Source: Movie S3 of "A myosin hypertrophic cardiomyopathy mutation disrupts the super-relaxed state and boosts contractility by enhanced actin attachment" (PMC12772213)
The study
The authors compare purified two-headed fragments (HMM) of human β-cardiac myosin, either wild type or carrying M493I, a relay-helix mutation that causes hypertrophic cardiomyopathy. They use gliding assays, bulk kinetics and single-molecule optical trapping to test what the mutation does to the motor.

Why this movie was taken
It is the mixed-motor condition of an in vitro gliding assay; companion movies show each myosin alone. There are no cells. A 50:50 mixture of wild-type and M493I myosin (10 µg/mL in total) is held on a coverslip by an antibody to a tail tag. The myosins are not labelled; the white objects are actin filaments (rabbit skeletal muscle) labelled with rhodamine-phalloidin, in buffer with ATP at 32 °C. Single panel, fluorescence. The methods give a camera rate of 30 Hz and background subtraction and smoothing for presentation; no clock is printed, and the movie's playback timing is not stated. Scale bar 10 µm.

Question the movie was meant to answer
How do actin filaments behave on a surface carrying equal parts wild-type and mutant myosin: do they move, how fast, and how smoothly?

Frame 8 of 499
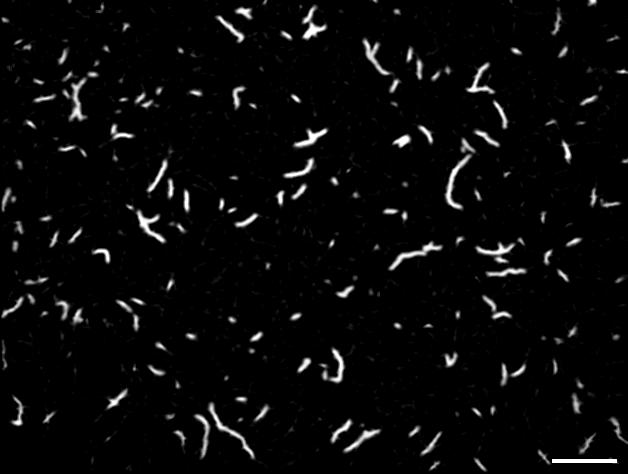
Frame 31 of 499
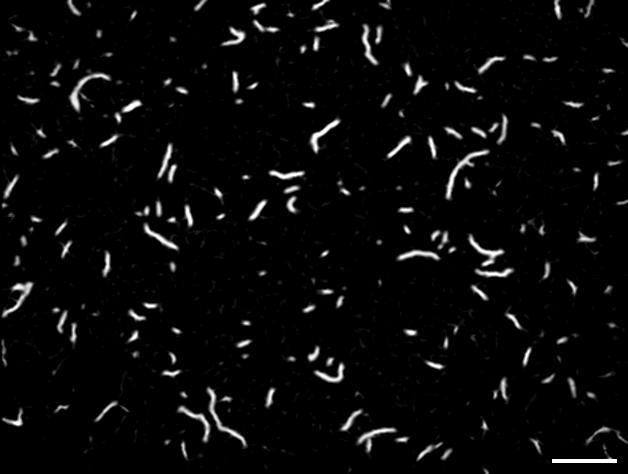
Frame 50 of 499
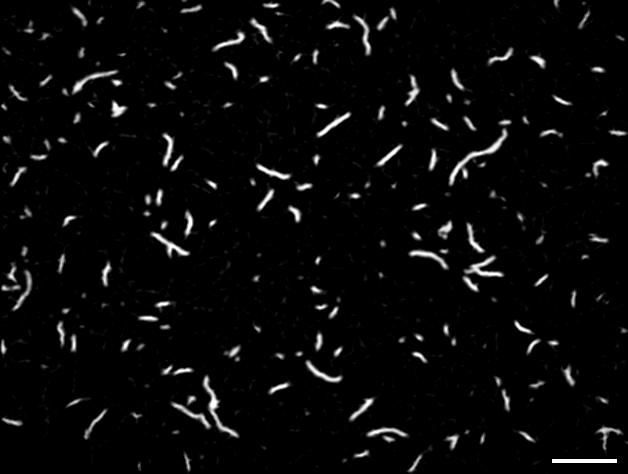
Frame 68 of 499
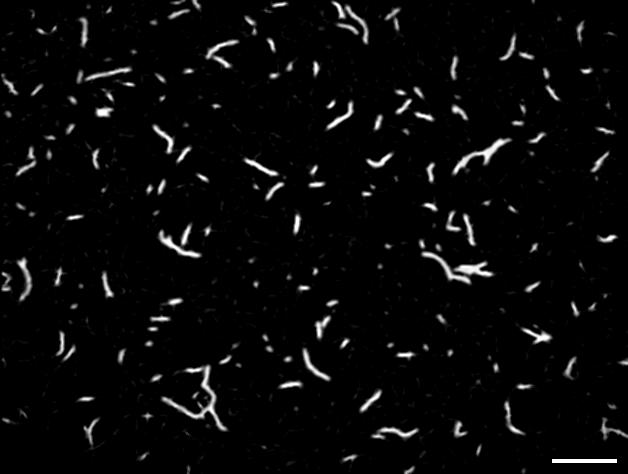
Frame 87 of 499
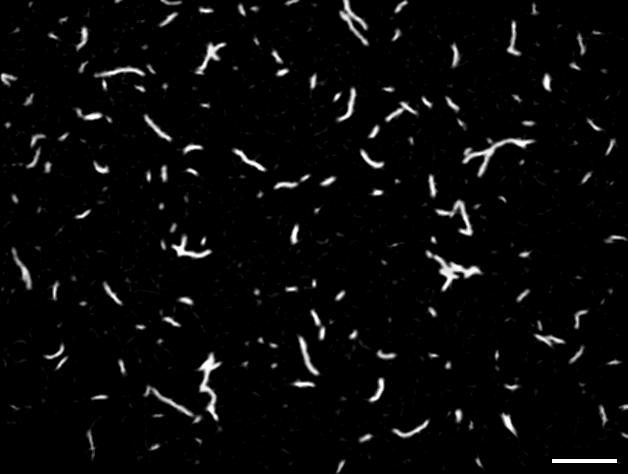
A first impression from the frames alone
A 50:50 surface glides almost at the M493I pace, not midway between the two motors. Earlier tracking in these notes gave a median near 0.097 µm per frame for the mixture, against about 0.31 for wild type alone and 0.088 for M493I alone in the companion movies. If all three movies share a frame interval, which is not stated, half wild-type heads raise the pace by only about 10% over the mutant. It is established that in gliding assays, heads that stay attached after their stroke can load faster ones. The inference is that M493I dominates the shared load, through longer attachment or higher resistance. The competing explanation is that equal protein mass does not mean equal active heads: the antibody could capture more M493I, or some wild-type heads could be inactive.

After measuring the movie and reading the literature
Mixed surface glides at nearly the mutant's pace
In one movie, actin on a surface given half normal and half mutant heart myosin glides close to the mutant's slow pace (962 of 963 tracks are below the midpoint between the two motors), a result the source paper already plots and attributes to drag from the mutant.

When fast and slow motors share a filament, it need not travel at their average pace. The first reader claimed that a 50:50 mix of wild-type and M493I cardiac myosin moves actin almost as slowly as the mutant alone. The pixels agree, with two limits stated first: there is one recording per condition, and nobody has shown how much of each myosin was bound.

I tracked filaments in the mixture and both companion movies. Median paces were 0.307 µm per frame on wild type, 0.086 on M493I and 0.096 on the mixture. Of 963 mixture tracks, 962 were below the midpoint of the two pure motors; the exception is a filament landing on the surface. The mixture sits about 4% of the way from mutant to wild type. Time step, time window, filament length and drift do not change this. One measurement disagreed: whole-field correlation gave 23%. It is sensitive to filament length, and a tracker-free measure on length-matched filaments gave 2.5-8%. That the mixture is near the mutant is secure within these movies; that it is exactly 11% faster is not, because regional medians overlap and a 4% clock error matters.

The clock caveat is largely answered. Published speeds imply 0.18-0.19 s per frame in all three movies, though this leans on the authors' own numbers.

The cause is not visible in the movie. Braking by longer and more frequently attached mutant heads is most likely, at about 85%. The paper measures detachment of 12 per second against 58, and calculates duty ratios of 0.2 against 0.017. In my linear weighting, lifetime alone predicts too fast a mixture, while duty ratio comes close without fully reaching the fitted weight. Convergence of detachment rates under load and the trap's lower temperature also count against a simple lifetime account. Unequal active heads remain the main rival, at about 10%, although both proteins share one tag and the surface was blocked with unlabelled actin.

None of this is new. The source paper plots speed against mutant fraction, cites this movie, fits a mixed-load model and attributes the shape to frictional loading by the mutant. The dose curve and mechanical fit requested by the first reader are already there. The nearest independent paper I opened mixes a different, non-motile long-attaching mutant with skeletal HMM and finds pauses, faster moving phases and finally arrest.

The observation is real and the interpretation is the authors' own, so the score is low. What remains open is the size of the mutant's dominance, which these movies cannot resolve.

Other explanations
1. Unequal capture or inactive WT heads (about 10% as main cause; a partial contribution is open). For: no surface count found; the weight exceeds that expected from lifetime or duty ratio. Against: both carry the same tag and antibody; surfaces were blocked with unlabelled F-actin, which limits dead-head drag; in the WT movie only 11 of 282 tracks are stalled. A linear blend would need roughly a 15-20-fold active-head imbalance.
2. Different playback intervals (about 2%). Against: implied intervals agree within about 4%.
3. Filament length or crowding (about 2%). For: lit area in the mixture is about twice that of either companion, and uncorrected correlation gave 23%. Against: length-stratified tracks give 2-5% and length-matched overlap 2.5-8%. Density itself was not matched.
4. Tracking bias, drift or stuck filaments (about 1%). Against: step, time and drift tests; mobile-only medians.

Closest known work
PMC12772213, the source paper (opened): same result, same movie, same explanation, full dose curve; nothing substantive is left as new. Nearest independent paper opened: PMC5524339 (in part). Same: a long-attaching myosin mutant mixed with a faster HMM at fixed total concentration. Differs: the mutant is Dictyostelium G680V, essentially non-motile; low fractions gave pauses and about twofold faster moving phases, and no sliding occurred above 50%. PMC7895523 (opened for mixture terms only): R712L cardiac myosin gliding and trap study; no mixed-motor gliding in the passages returned. The mixed-motor model papers (refs 46, 47 of the source) were not opened.

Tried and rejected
Did not remove the result: step size, time windows, length classes, stuck-track exclusion, drift subtraction, repeated-frame check, bleaching (mean intensity falls about 26% in the main movie; speed by about 4%), clock back-calculation. Went against the 4% figure: uncorrected image correlation, 23%; explained in large part by filament length, since length-matched overlap gives 2.5-8%. WT-pace subpopulation: none; the sole candidate is a landing filament. Lifetime-only mixing: predicts too fast a pace. Not done: density-matched comparison, tests of smoothness.

